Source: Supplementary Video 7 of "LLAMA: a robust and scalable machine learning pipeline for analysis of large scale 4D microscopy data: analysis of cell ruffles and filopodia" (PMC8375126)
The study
The authors build software to segment, track and view surface projections (ruffles, spike-like filopodia, and filopodia-like "tent poles" embedded in ruffles) in 3D lattice light sheet recordings of live RAW264.7 mouse macrophages labelled with the actin marker LifeAct, with and without stimulation.

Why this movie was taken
It shows one ruffling event from a sample treated with bacterial lipopolysaccharide (LPS), picked by a computational filter and random sampling for close visual inspection. Left: fluorescence image (grey, actin). Right: the same view coloured by machine-learning class, apparently as a probability map: green cell body, blue ruffle, red filopodia/tent pole, black background; blended colours would mean uncertain class. Both are direct captures from the 3D viewer. 18 frames, about 5.3 s apart, clock 0 to 89 s. No scale bar. Which structure is the sampled ruffle is not marked.

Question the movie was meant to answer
How do ruffles and filopodia/tent poles on the cell surface change in shape and position over time, and how are they related to each other?

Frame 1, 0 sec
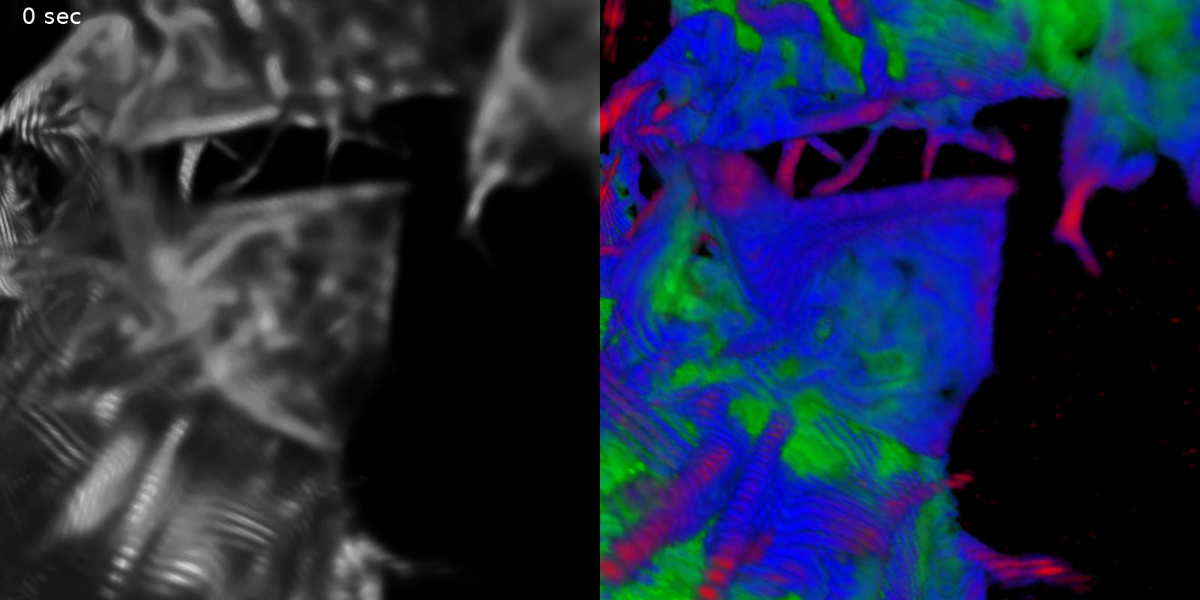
These are LPS-activated macrophages, whose cortical actin is pushing the membrane out into sheets and spikes. In macrophages generally, Rac and Arp2/3 drive branched actin networks that raise ruffles, while formins and bundling proteins such as fascin build the parallel filaments of filopodia. Tent poles are similar bundles embedded in a ruffle, thought to raise and brace its membrane, and ruffles that fold over can close into macropinosomes. LifeAct reports where F-actin is concentrated, not which nucleator made it. The movie asks whether spikes and sheets arise separately or convert into one another.

At the start, the cell already carries a broad, angular sheet classed mainly as ruffle. Actin is enriched along its straight margins and in ribs converging on a dense node at its base, as if bundles hold the membrane taut, though folded membrane seen edge-on would look similar. The classifier mixes ruffle and filopodia along the upper rim, so a tent pole may lie there. Thin filopodia, some branched or crossing, span much of the gap to the neighbouring actin-rich surface, which could be another cell or another part of this one. A tapered, filopodium-tipped projection extends from a separate lobe. One frame cannot show which structures are growing or retracting.

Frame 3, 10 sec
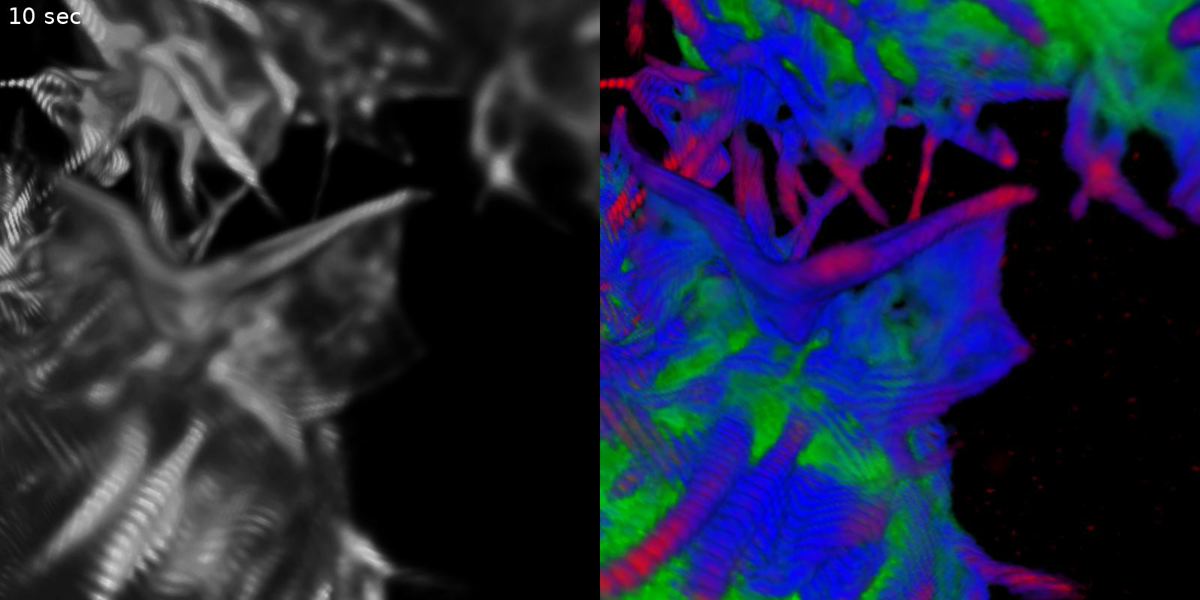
The ruffle remodels within seconds: its upper rim buckles into a deep V while its far corner stays nearly in place. By 10 s a continuous, actin-rich ridge follows the bend, and the dense node at the base has become less distinct. This fits a sheet folding over or sagging between stiffer supports, though tilt toward the viewer could contribute. The filopodia/tent-pole signal strengthens toward the far tip, and a separate patch shifts along the rim, so a bundle may be embedded there, but a thick fold could be classed the same way.

Lower down, the free margin pushes out a pointed, LifeAct-poor lobe, probably fresh membrane extension by a thin branched network. Across the widening gap, the facing surface loses its smooth edge and shows separate spikes, one projecting into the gap by 5 s and then angling downward; whether its sheet split or folded away is unclear. The separate lobe's tapered tip now forks from an actin-rich base.

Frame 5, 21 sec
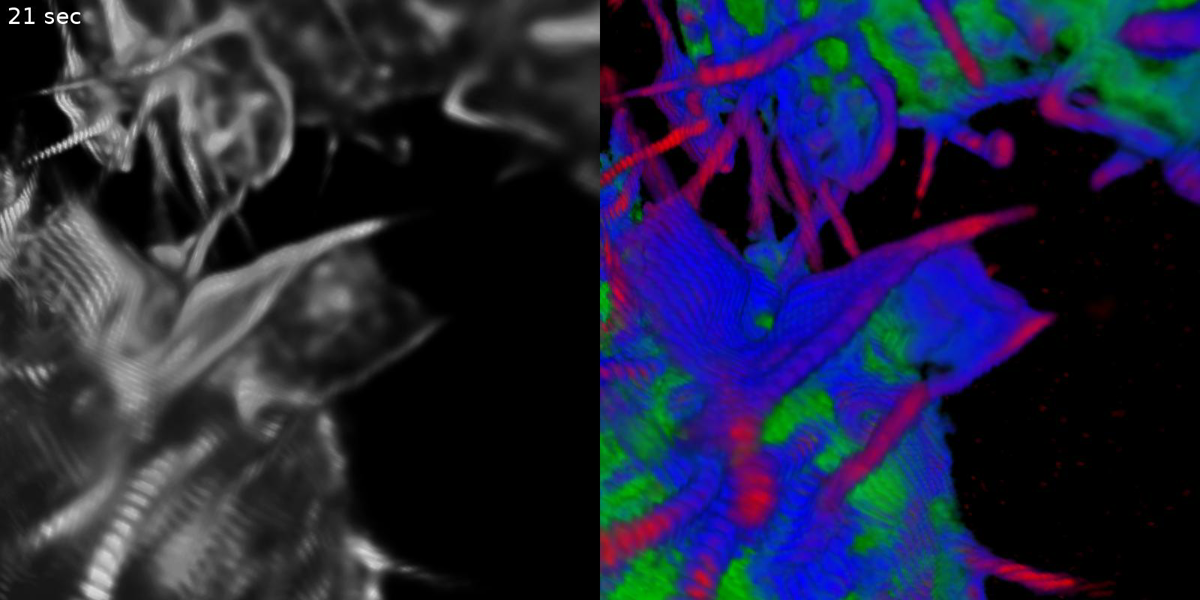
The ruffle folds back over the cell. Its ridge keeps sweeping inward, so the bend sinks toward the cell body while the far tip barely moves, and by 21 s a broad face of sheet is exposed behind it. This suggests a membrane hinged near a stiff, actin-rich support.

The web between that support and the lower lobe recedes mainly after 15 s, leaving the tip projecting as a filopodium-classed spike. That supports an embedded tent pole being uncovered as its sheet withdraws, rather than a filopodium growing anew. The lower lobe's tip is classed as filopodium by 15 s and its rim straightens and gains actin by 21 s, so a second rib may be forming there. The moving filopodia patch follows the bend inward and by 21 s lies just below the ruffle's base, where a tapering, banded tail of actin begins to show. It could be a third bundle aimed toward the viewer, since the fluorescence fades in structures nearest the viewer; a fold misread as a bundle is still possible.

On the facing surface, an actin-rich rim curves around a hollow, cup-like but not closed. The separate lobe's fork gives way to a bent, actin-rich edge, probably by folding.

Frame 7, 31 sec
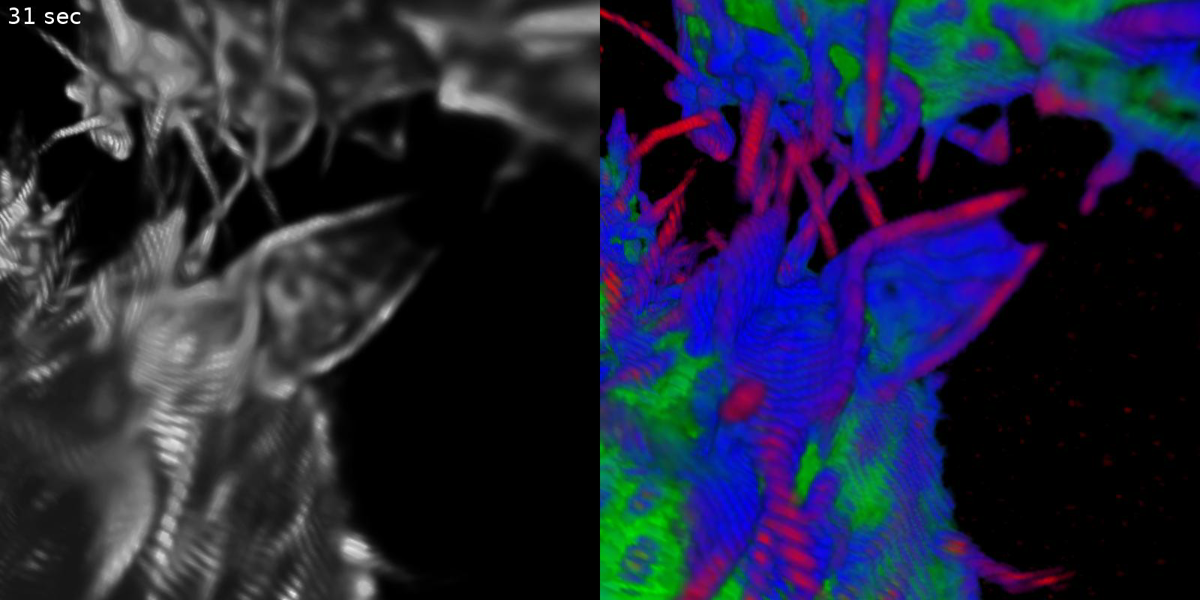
The ruffle now forms an open pocket: two stiff ribs with a thin membrane web between them. The upper ridge, a sweeping curve at 21 s, develops a sharp corner and drops steeply to the base, while the lower rib becomes a continuous LifeAct-rich edge, strengthening the case for a second tent pole. The gap at its base closes from view, and the rib tips draw steadily together as the web again reaches closer to them. The earlier web withdrawal was therefore not simply a one-way retraction; the web may have regrown or been redrawn as the ribs swung, and changing tilt could exaggerate the convergence. The pocket could precede macropinocytosis, but no closure is visible.

Below the bend, a LifeAct-rich column classed as filopodia is plain by 26 s, where the moving filopodia patch had arrived at 21 s. This continuity suggests that patch and column are one bundle, probably a third pole swinging down into clearer view, although a pleat remains possible. The facing surface's cup-like rim shrinks without sealing.

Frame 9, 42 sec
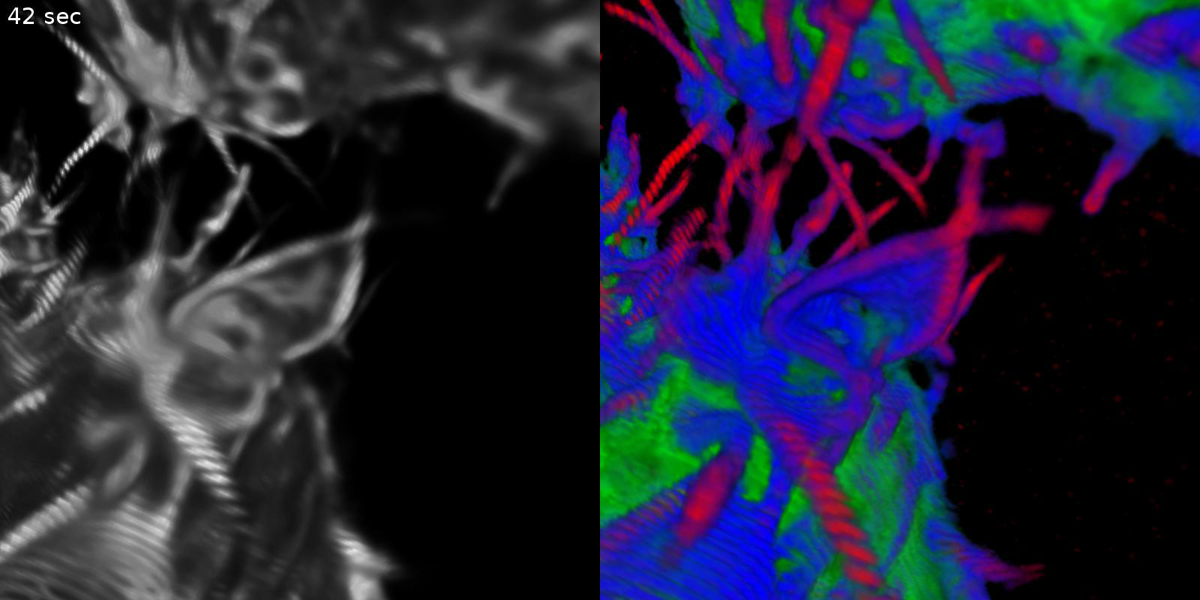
The ruffle's two ribs converge and cross, turning the open pocket into a cup rimmed by actin. Their tips meet by 36 s; by 42 s they form an X, one tip continuing outward and the other, probably the lower rib's, toward the facing surface. Two ends projecting beyond the web favour real tent poles over thickened folds, although ribs at different depths could only appear to cross. In LPS-activated RAW264.7 macrophages, other work found that tent poles converge, cross and twist, collapsing the veil between them into macropinosomes (PMC11507850), so this may be an early closure step. The cup's interior stays exposed, with curved folds and some cell-body signal, so sealing is not shown.

The ridge's bend tightens into a hairpin, deepening the pocket. Below it, the filopodia-classed column persists as it swings sideways, making a bundle more plausible than a pleat. A thin spike appears beside the lower rib by 42 s; it could be new or newly uncovered. On the facing surface, the larger cup-like rim collapses by 36 s, and by 42 s small actin-rich rings or arcs mark the same place. They may be smaller cups left by that collapse, or curled ruffle edges.

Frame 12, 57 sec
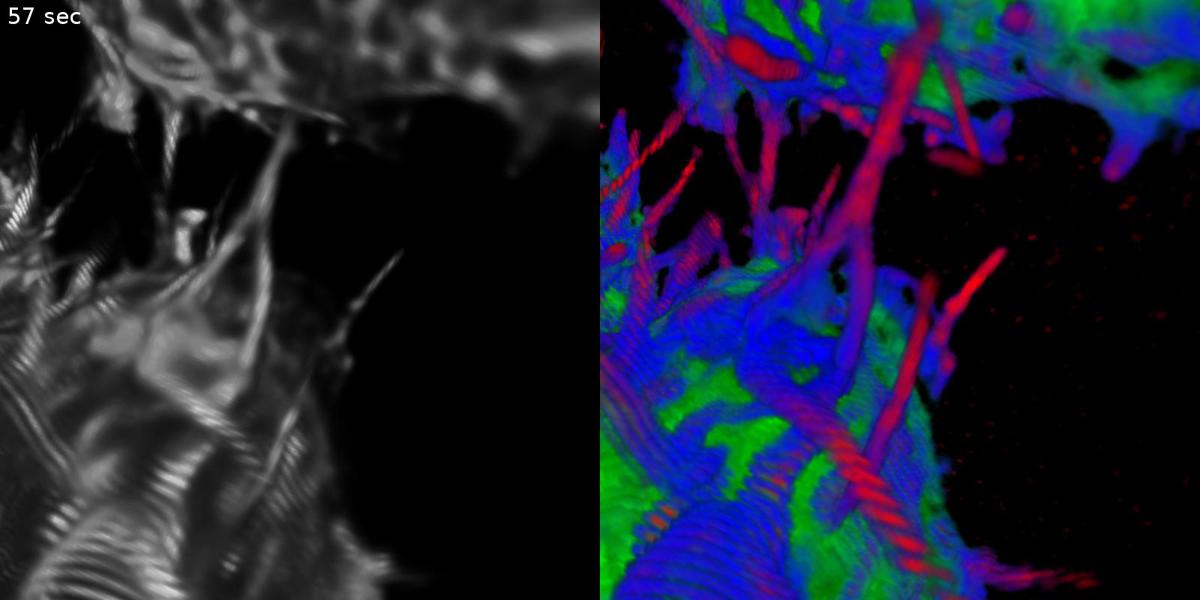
The two ribs swing upright and come together into one shaft, drawing the cup's mouth inward. Their crossed ends are still separate at 47 s; by 52 s the outward-pointing one has rotated toward the facing surface, and by 57 s they form an inverted Y whose single stem reaches across the gap in projection. This strengthens the tent-pole reading: two bundles are probably zippering or twisting together, although alignment along the line of view could also make them look merged. In the LPS macrophage model, such twisting constricts the veil into a macropinosome. Here the web narrows and an actin-rich sheet fills the base, but openings remain, so sealing is not shown.

The thin outer spike stays on the cell margin as the rib moves away, so it is a separate filopodium. Another long spike is already rooted below the ruffle at 47 s; its root stays put while its tip swings away from the ruffle toward the cell margin by 57 s. It pivots like an independent filopodium rather than growing there anew. The column still runs into the bend, perhaps as one continuous support. The facing surface's rings are gone by 47 s, leaving linear folds, so those cups or curls lasted only seconds.

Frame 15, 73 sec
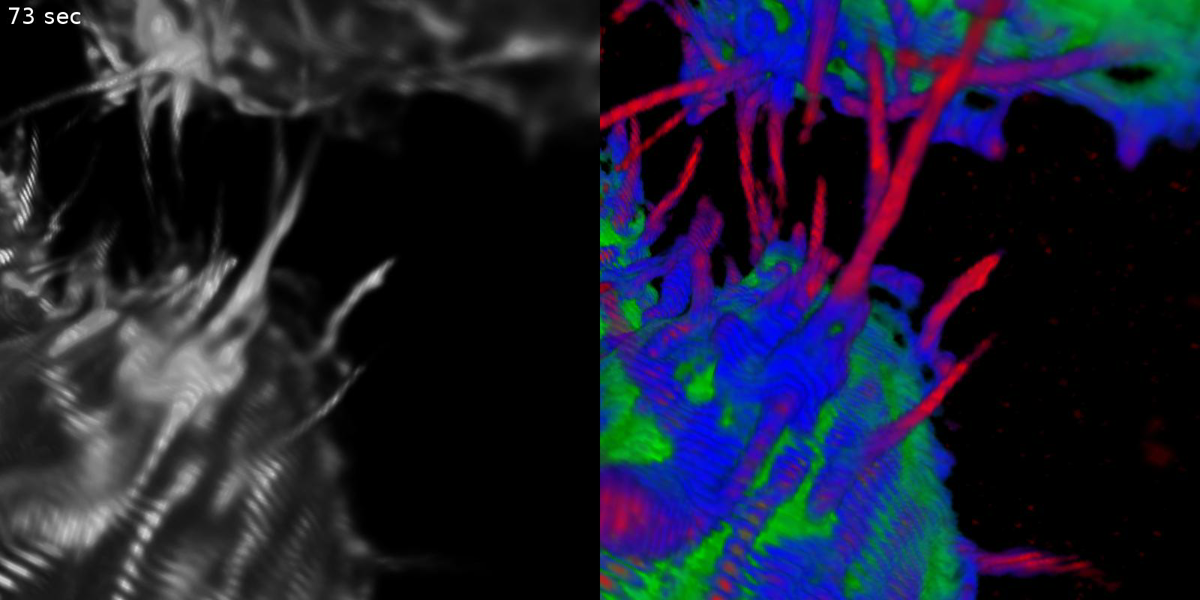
The joint between the two tent poles slides down toward the cell, gathering the ruffle into a compact, actin-rich knot. The fork between their roots stays open at 63 s, moves lower by 68 s, and by 73 s leaves one thick shaft with only a small opening at its base. Farther out, a thinner second spike begins to part from the shaft beside the facing surface by 68 s, and by 73 s the split has moved well down toward the knot. This second spike is probably the other pole's tip, so the poles close together at their roots while separating at their ends, as a sliding or twisting crossover would do. A neighbouring filopodium touching the shaft remains possible, and no rotation of one pole around the other is resolved. The web between them collapses into rounded folds at the shaft's base, as expected if its mouth is being cinched toward a macropinosome; no sealed vesicle is visible.

The column swings across the cell after 63 s while its upper end stays at the knot. This sweep makes it more likely a third pole attached to the ruffle with its far end free; drag on the shared membrane may move it.

The outer filopodia persist independently, one swinging outward past the margin.

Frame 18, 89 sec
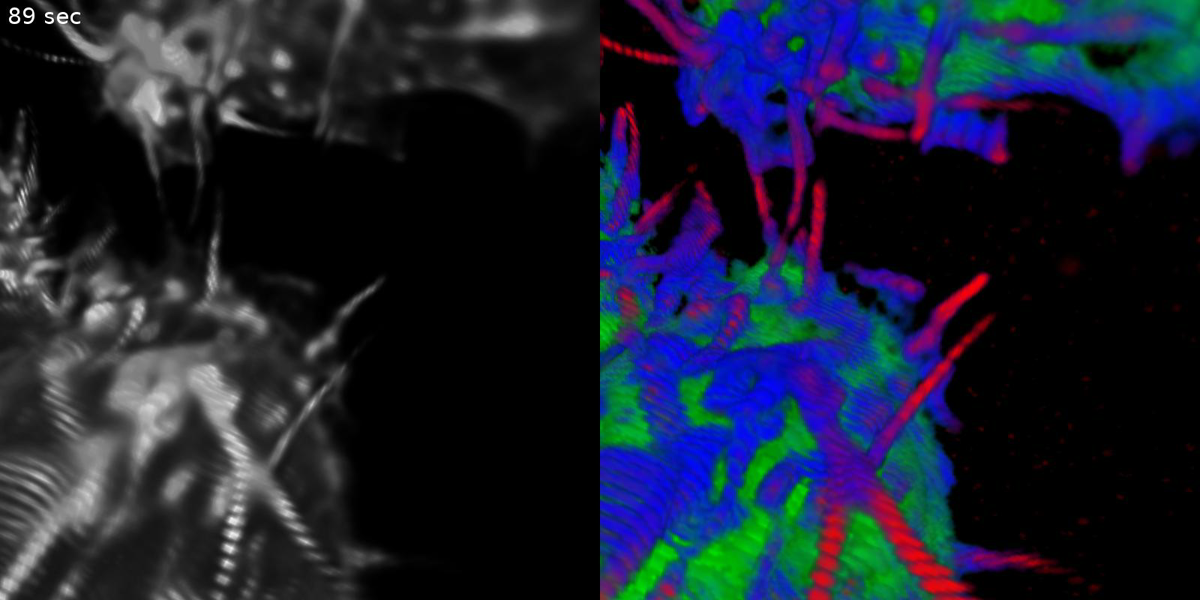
The paired tent poles apparently flip back over their own cell, swinging about the ruffle's knot. At 78 s they still reach across the gap and the split between their tips has moved farther toward the cell, but by 84 s both spikes have left it and a broad fork rises from the knot, its arms pointing away from the facing surface. The switch fits within one frame interval, so its path is unseen. The two spikes leave together, which supports their being the tips of the paired poles. The third pole still trails from the knot as a separate strand at 84 and 89 s, so the fork's arms are most likely the pair itself and not that column. By 89 s the arms' shared stem has roughly doubled in projected length and the angle between them has narrowed from about 100° to about 40°. The poles are therefore probably joining again from their roots outward, consistent with twisting, although perspective could exaggerate both changes.

The knot flattens into a folded sheet. The movie ends with no visible sealed macropinosome.

On the facing surface, membrane now spans the upper part of two filopodia that were separate at 73 s, leaving an opening between them. This suggests that filopodia can become tent poles as a veil extends between them, though a sheet swinging into line remains possible.

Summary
LPS-activated macrophages push out actin-rich sheets and spikes. In macrophages generally, branched actin networks drive the sheets and parallel bundles stiffen the spikes and tent poles. Here, a broad, taut ruffle (0 s) buckles within 10 s and folds back over its cell. By 21 s its web has receded between two stiff margins, leaving filopodium-classed tips. The ribs converge around an open pocket (31 s), meet at 36 s and form an X by 42 s. By 57 s they make an inverted Y reaching across the gap to the facing surface. The joint between them then slides toward the cell: by 73 s their roots have closed into a thick shaft above gathered membrane, while a thinner spike, probably the second pole's tip, has split off farther out. Both spikes leave the gap between 78 and 84 s, and a fork then lies over the ruffle's own cell. The poles probably flipped back, though this was not seen; a third, column-like bundle remains separate from the fork. The sequence resembles the tent-pole crossing and twisting reported to close macropinosomes in RAW264.7 cells (PMC11507850), but no sealed vesicle or resolved twist appears here. Other work saw no tent-pole-like structures in bone marrow-derived macrophages, so this route may be particular to RAW264.7 cells (PMC8355319).

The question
Partly answered. The ruffle changes from sheet to pocket to gathered folds within 90 s, while its supports swing, cross and bundle (0, 21, 42, 57 and 73 s). Spikes and sheets are physically linked: ribs border the web, their tips project beyond it, and web withdrawal can expose a tip as a filopodium-like spike (21 s). Membrane spanning two filopodia by 89 s suggests the reverse conversion, although a sheet may have swung into line. Outer marginal filopodia pivot and persist separately (47–89 s), so not every spike belongs to this ruffle. Projection, the unseen flip and class maps that are not independent molecular evidence leave origins, pole identities and fate unresolved.

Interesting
1. The poles reach the facing surface, then leave the gap within one interval (57–84 s). This could be release of adhesion or tension, or free swinging; contact is uncertain. Faster 3D imaging with separate membrane labels, and laser cutting of a pole, would test this.

2. A third, column-like bundle stays joined to the ruffle's base and later its knot while its far end sweeps over the cell (26–89 s). The filopodia patch that travelled along the rim from the start may be the same bundle seen nearly end-on. It might help gather the membrane or be dragged passively. I am moderately confident of the attachment, but not of its role. Its banding is probably a sampling effect, not helical actin. Tracking its 3D position and cutting it would test the role.

3. On the facing surface, a larger cup-like rim collapses by 36 s, small actin rings mark its place at 42 s, and these are gone by 47 s. They could be short-lived cups that abort or close, or curled ruffles; confidence is low. Fluid-phase dextran with membrane and PIP3 reporters would separate these, and could also show whether the main ruffle internalised fluid.

